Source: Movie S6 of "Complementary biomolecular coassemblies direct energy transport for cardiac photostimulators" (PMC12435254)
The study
The authors make films from two peptides carrying light-absorbing organic semiconductor units (4T and PDI), place cultured heart muscle cells on them, and test whether pulsed light affects the cells without genetic modification.

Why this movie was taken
It is the control without peptide. Neonatal rat ventricular myocytes (NRVMs) on a glass control substrate are filmed during 415 nm LED light pulsed at 2 Hz; Movie S5 shows NRVMs on glass before light. Elsewhere the paper describes its glass controls for NRVMs as fibronectin-coated. One panel, transmitted-light view that looks like phase contrast; no fluorescent marker is named. The blue tint is not explained and should not be read as a signal. The printed clock runs from 0 to about 300.7 s (about 5 min); the original recording was 8826 frames, 34.117 ms apart. Scale bar 100 µm.

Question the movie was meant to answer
How do NRVMs on glass without peptide behave during pulsed light, and does any contraction change over the recording?

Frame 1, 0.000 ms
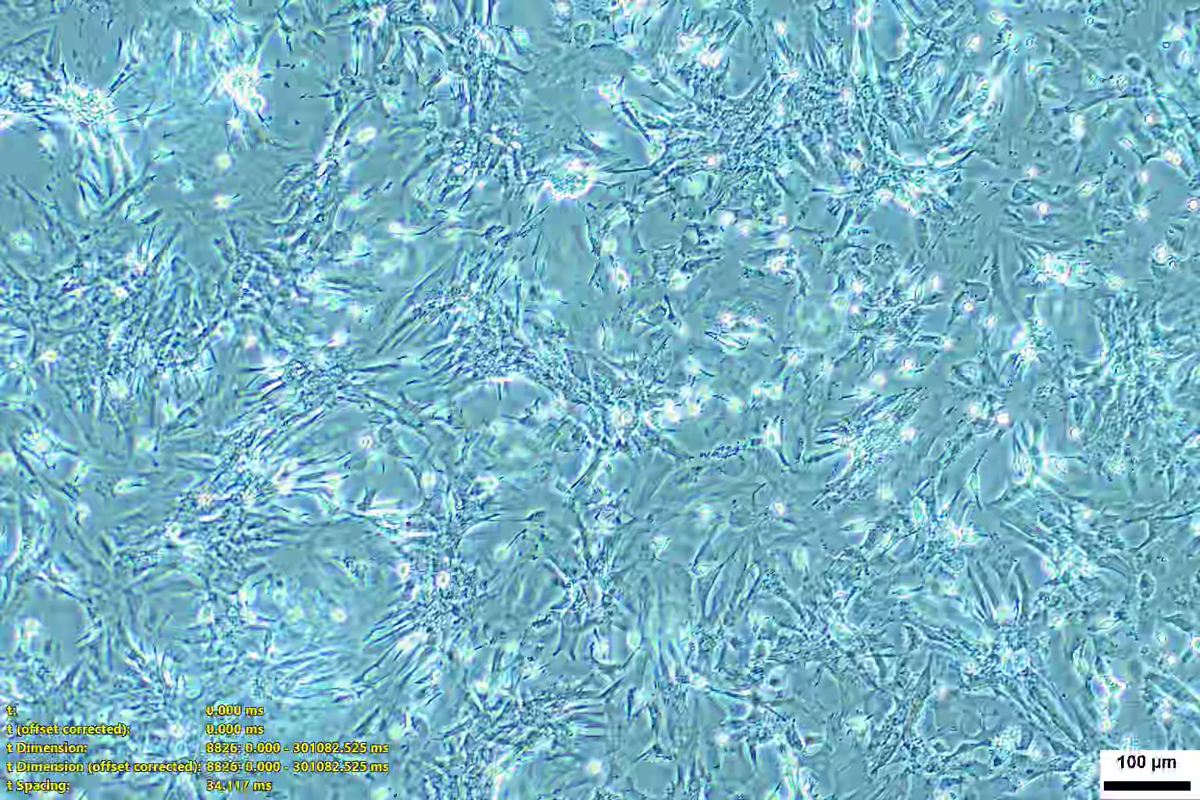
These neonatal rat ventricular myocytes form a network that can contract without nerves. In cultures like this, some cells depolarise spontaneously; calcium entering through L-type channels triggers release from the sarcoplasmic reticulum, and calcium binding to troponin lets the sarcomeres shorten. Gap junctions pass the depolarisation on, so connected cells can beat together while poorly joined islands keep their own rhythms.

Here the myocytes sit on glass with no light-absorbing peptide, so the 2 Hz, 415 nm pulses should have no designed route to the membrane. The control tests whether light alone alters beating, for example through heating or through native flavins and porphyrins, which absorb near this wavelength and can generate reactive oxygen species. Pacing would appear as contractions locked to 2 Hz; injury, as slowing, arrest or sustained shortening.

At the start, the cells have attached and spread into an uneven network: elongated cells bundle into dense, granular foci with processes radiating outward, probably myocyte-rich clusters. Thin, flat cells fill much of the space between them, and some may be fibroblasts, which commonly persist in these preparations. Scattered round, refractile cells are probably loosely attached or dying. The foci look physically linked in places, but one still frame cannot show whether they are beating or electrically coupled.

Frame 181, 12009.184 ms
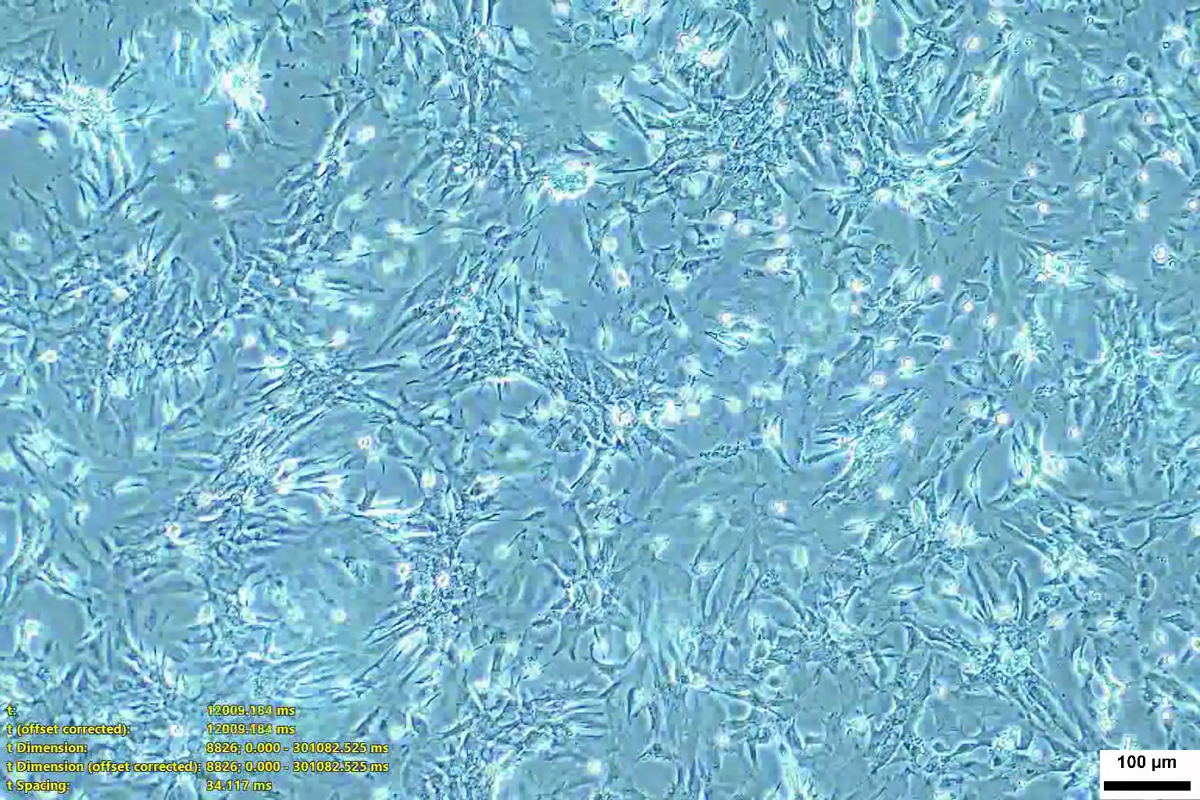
One small patch of myocytes is already beating on its own: its cells jerk about 3 µm at 0.5, 4.9 and 9.8 s and fall back by the next image, while the large foci, their processes and the flat cells stay still. That fits an island paced by its own spontaneously depolarising cells and too poorly coupled to excite its neighbours. Images come about 0.55 s apart, as long as a twitch or longer, so some beats are probably missed and these intervals are upper limits.

The passing tint shift covers cells and bare areas alike. It is absent from Movie S5, the pre-light recording of this same field, and recurs at 2 Hz, so it is almost certainly the light itself. It first appears at 7.6 s, so at least the first two twitches probably came before or at the very start of illumination and did not need it. Resting architecture elsewhere is unchanged, with no contracture, rounding or detachment.

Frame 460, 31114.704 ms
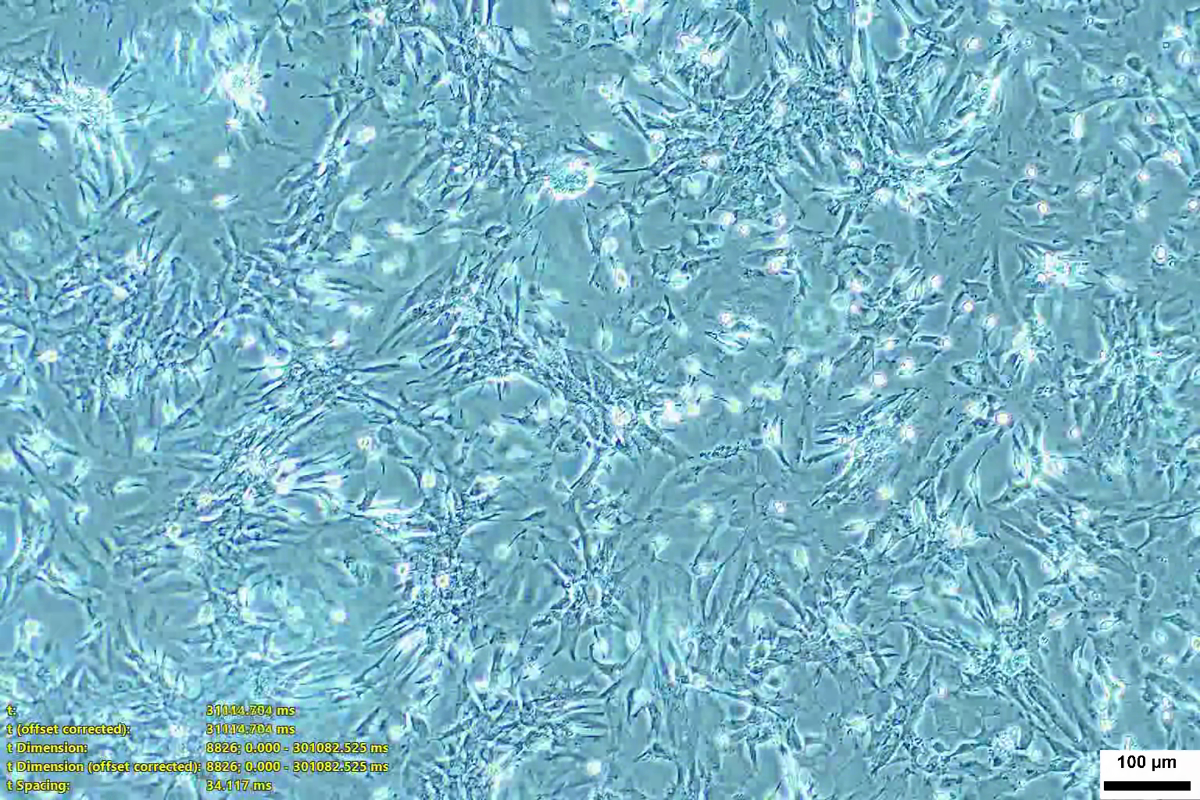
The myocytes contract as coordinated networks for the first time in this recording. At 15.3 s the granular network around the compact rounded focus moves slightly. At 15.8 s a much larger network, including the fan of elongated cells and the cells bordering the rounded spaces, pulls inward toward several foci at once, by up to about 4 µm. A pair of small foci on its border joins in. Shortening across more than half a millimetre within one image means that excitation spreads between these foci, presumably through gap junctions. The half-second order could mean that the granular network excited the larger one, but a single instance may be coincidence.

By the next image most of the displacement has gone, so the cells relax, as calcium removal by the sarcoplasmic reticulum pump and sodium-calcium exchanger would allow. One contraction amid about forty 2 Hz pulses is not pacing. The small patch keeps beating independently every 2-5 s, and round cells stay attached.

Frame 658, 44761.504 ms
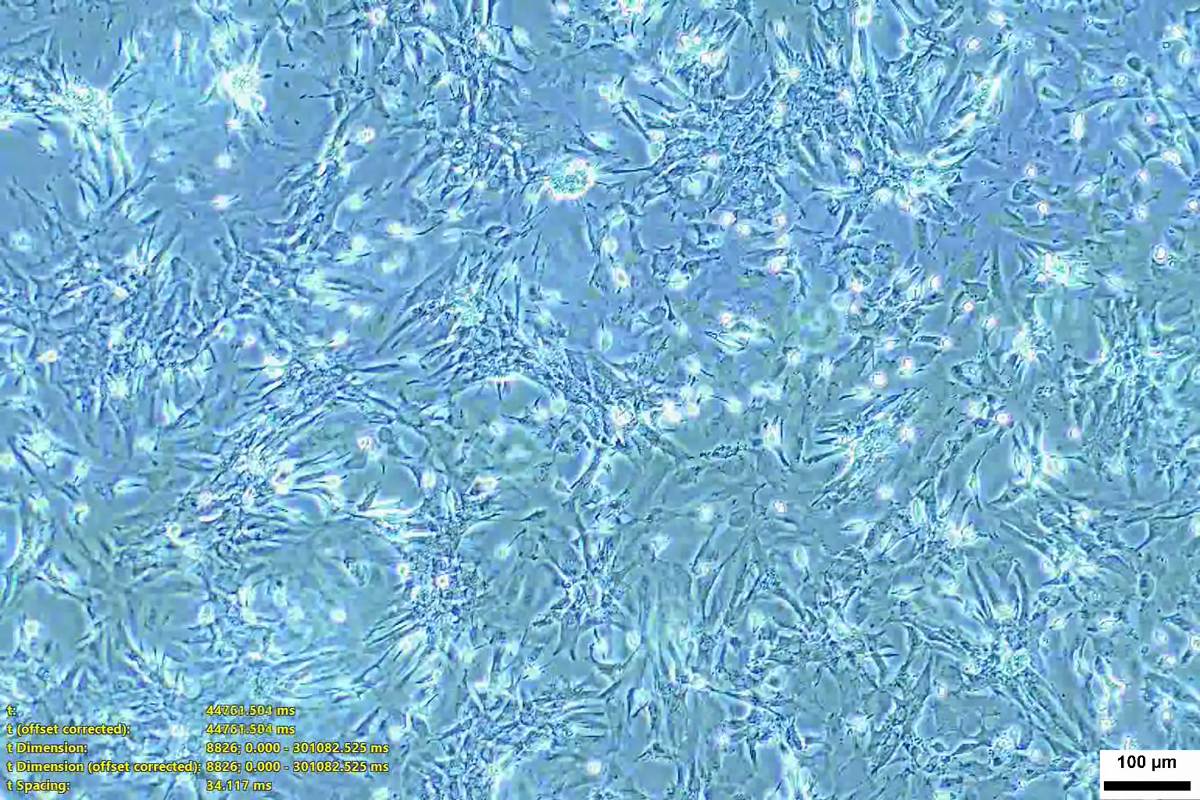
The largest network contracts again, at 35.5 s, in nearly the same pattern as about 20 s earlier: the fan, the foci and the cells bordering the rounded spaces all draw inward by up to about 4 µm, and the two small border foci move with them. By the next image about a quarter of the displacement remains. A repeated pattern shows that these foci form one electrically joined unit, while the granular network beside it stays still this time and so can be left unexcited.

Rigid glass does not hold the contractions isometric: processes visibly slide toward their foci although the cells stay anchored. The rate is very low, with one network twitch among about 27 pulses, so the light is not triggering contractions one for one. Automaticity in these cells is probably weak, with spontaneous depolarisation rarely reaching threshold. The small independent patch beats on, and no lasting shortening or detachment appears.

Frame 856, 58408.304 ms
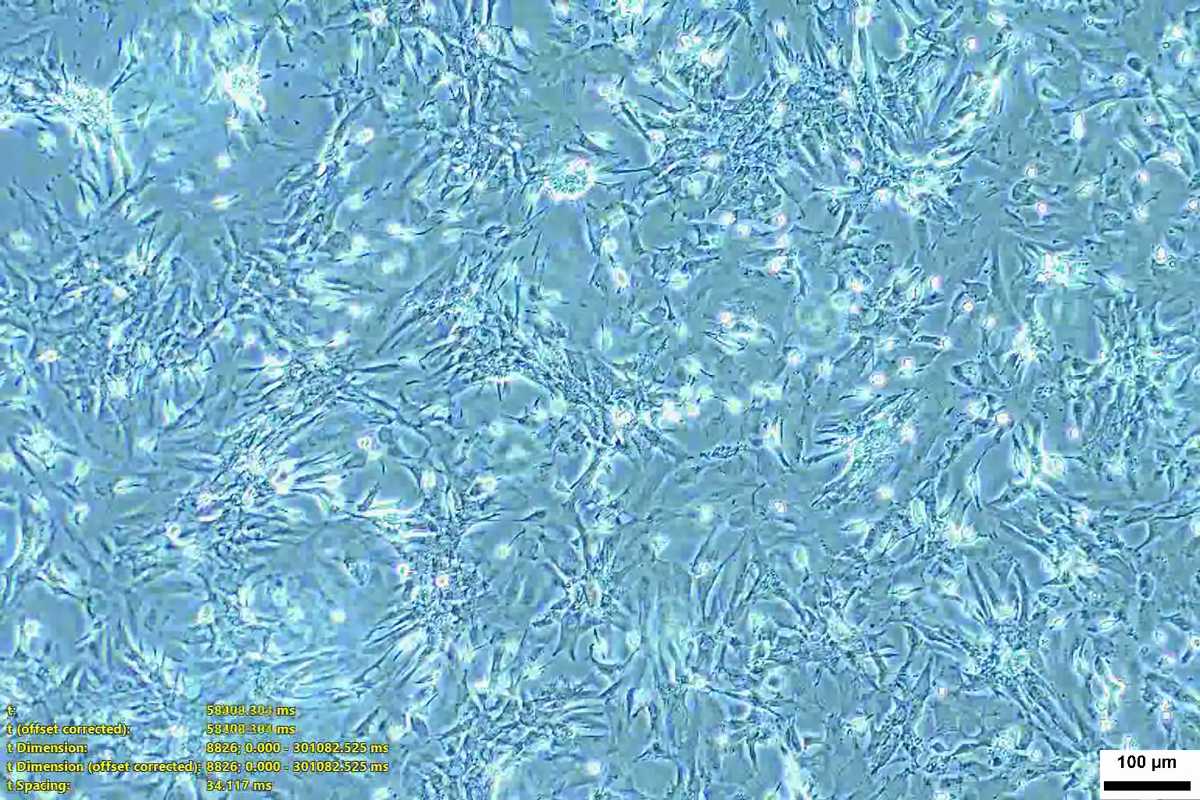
The large networks stay quiescent throughout this interval, although they contracted earlier. The fan, the star-shaped foci and the granular network keep their outlines through about 27 pulses. Successive images step through the 2 Hz cycle in increments of about 46 ms, sampling all of it every 6 s, so a contraction after each pulse would have been caught repeatedly. Light without peptide is therefore not pacing these cells, even though they can contract.

The small patch is the exception. It twitches in at least six images between 45 and 58 s, at intervals of roughly 2-5 s. Its beats spread no farther, so either the patch is poorly joined to the rest or its current is too small to bring the larger mass of resting cells to threshold. That mismatch between a weak source and a large sink is known from other heart tissue; here it is a guess. Round cells remain attached, and no contracture develops.

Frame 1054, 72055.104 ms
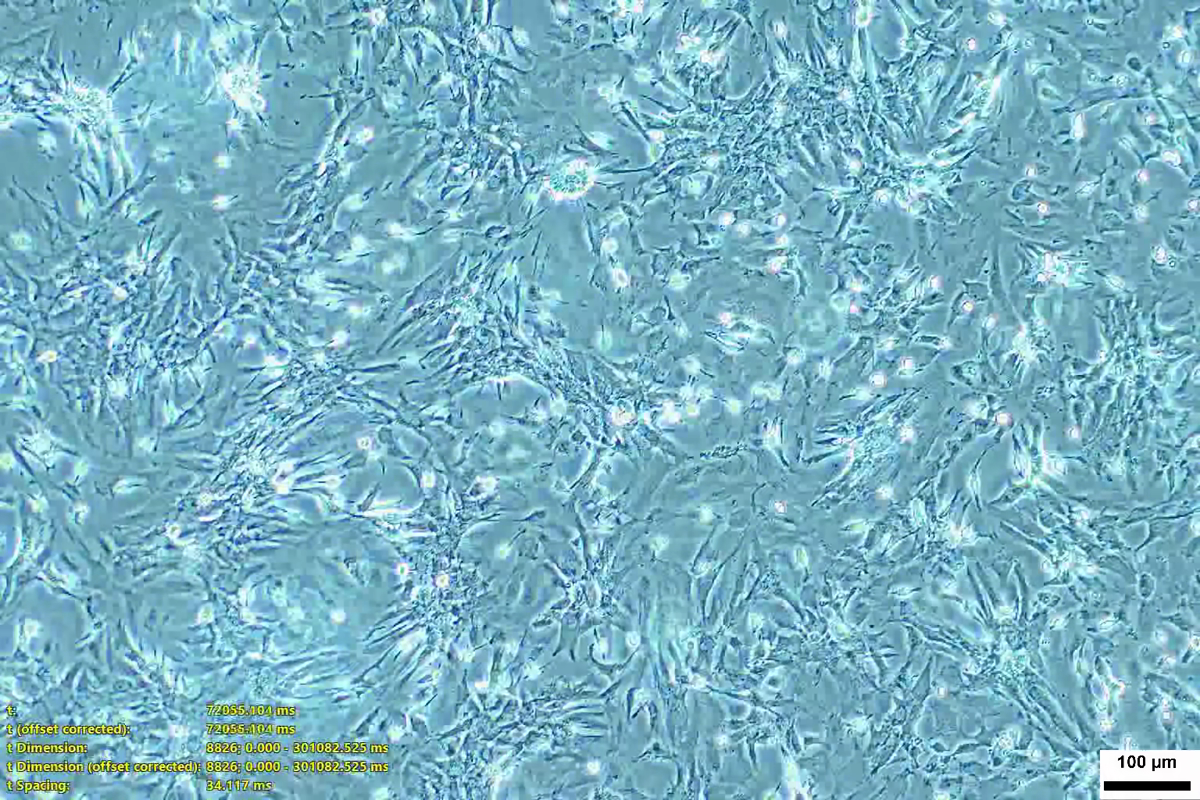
The large networks remain quiescent to 72 s, making more than half a minute without a network contraction while 2 Hz pulses continue. The foci and their fanned processes keep their lengths, and the gap beside one focus neither widens nor closes. Because the images sample the whole pulse cycle, this silence argues directly against light-driven contraction on glass. It does not mean that the cells are inexcitable, since the same network twitched at 15.8 and 35.5 s.

The small patch continues to beat every few seconds, at 60.0, 63.3, 67.1 and 72.1 s among the images available. A pacemaking patch beside silent myocytes shows that automaticity is local in this culture. Calcium overload in the layer as a whole is unlikely, because it would tend to produce repeated spontaneous release or sustained tension, and neither is visible.

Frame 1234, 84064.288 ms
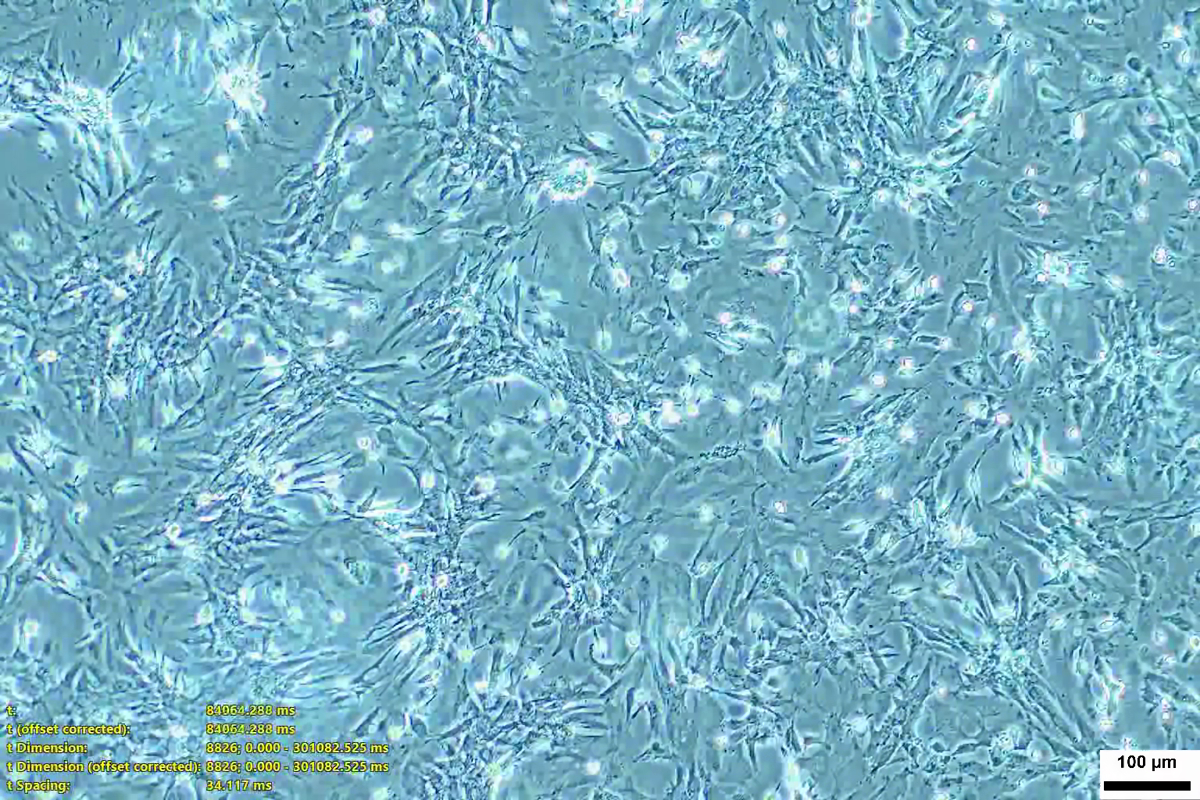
The largest network contracts again at 76.4 s after about 40 s of rest, its strongest twitch so far. The fan, the star-shaped foci and the cells bordering the rounded spaces pull inward together by up to about 6 µm, and the small border foci contract with them. The granular network stays still. The displacement falls to about a quarter by the next image, so the cells shorten and relax rather than entering contracture.

A larger displacement than before may mean fuller calcium release after a longer rest, which allows the sarcoplasmic reticulum and its release channels to recover. It could equally mean that this image fell nearer peak shortening; at 0.55 s per image the two cannot be separated. Three network contractions in 84 s, at intervals of about 20 and 41 s, have no relation to a 2 Hz stimulus. The small patch keeps its own faster rhythm, and round cells stay attached.

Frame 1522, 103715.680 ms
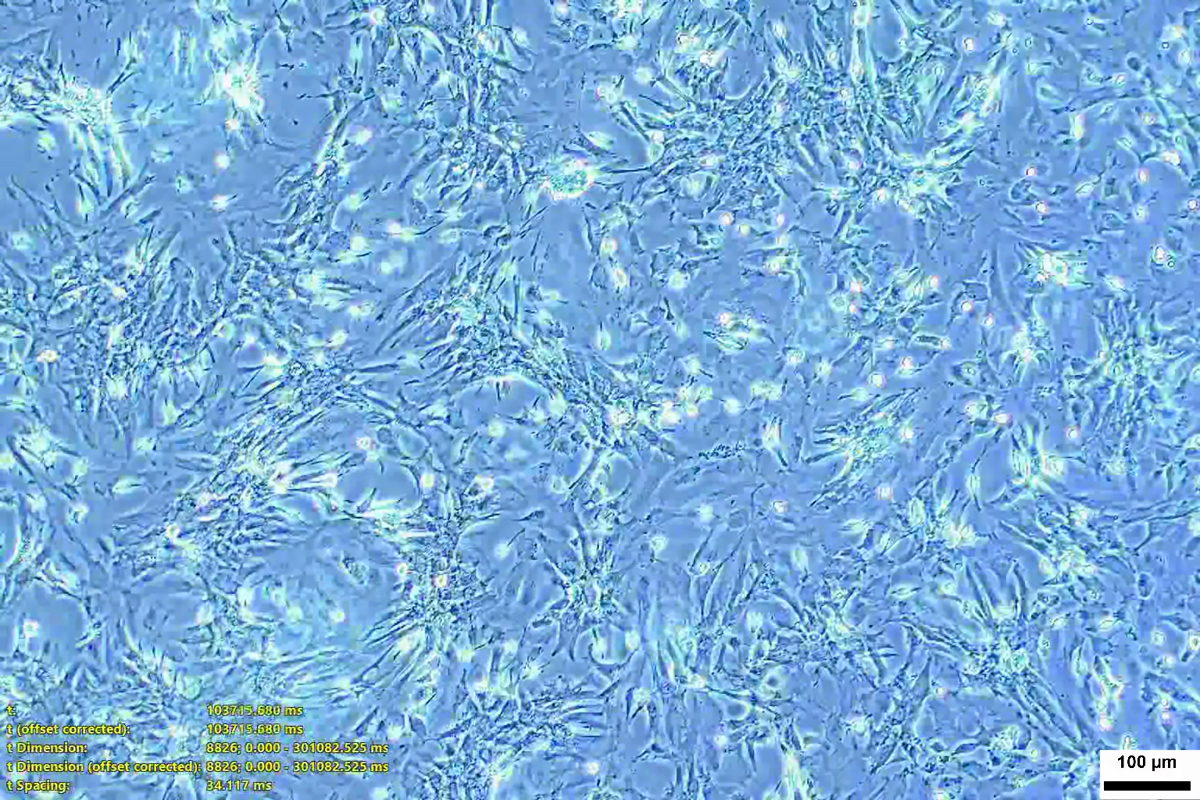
Two separate networks contract at different times, so the culture is divided into electrically distinct territories. At 88.4 s the granular network around the compact rounded focus pulls inward by up to about 5 µm, spanning roughly 0.8 mm, while the largest network does not move. At 101.0 s the two small border foci shorten first, and the largest network is found contracted, more weakly, in the next image.

The border foci had moved in the same image as the large network before; here they lead. That suggests that excitation starts at or near them and crosses into the large network after a delay at a weak junction. The delay could be anything up to about a second, and the weaker displacement may simply show a twitch already relaxing. The isolated patch beats on. None of these contractions repeats from pulse to pulse, so light alone still shows no pacing, and no lasting shortening or detachment appears.

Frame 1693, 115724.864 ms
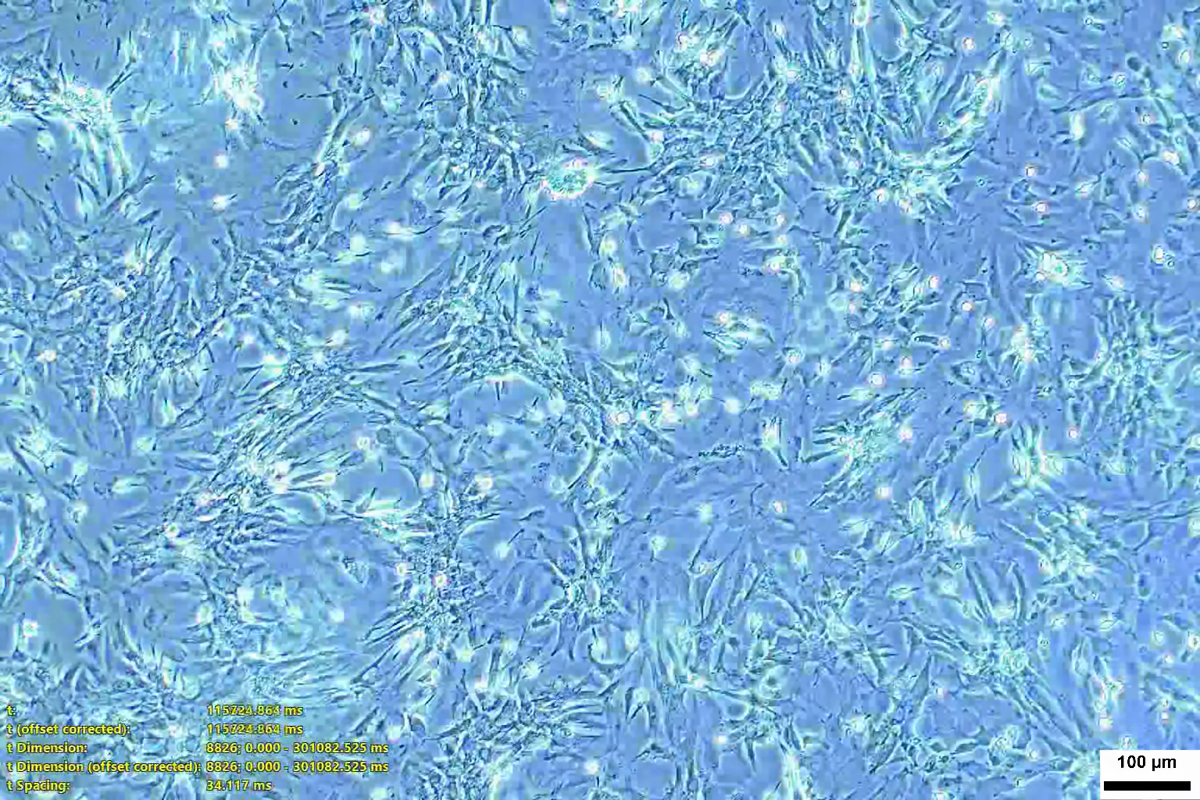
Excitation again seems to reach the largest network from its border. At 108.6 s the two small border foci contract together with a third territory, an outlying group of foci not seen to move before. In the next image, at 109.2 s, the largest network is weakly displaced. This repeats the order seen at 101 s, supporting conduction from the border foci across a slow or partly blocked junction, although two instances cannot prove it.

The outlying foci may share the same trigger or have fired by coincidence. Their movement of up to about 4 µm shows that they too contain working myocytes, so even regions that have been silent retain excitability and contractile machinery. All of them relax within a few images. The granular network is quiet, and the small isolated patch slows or is caught less often. Round cells stay attached, and resting outlines return, so the accumulating light dose has produced no lasting shortening.

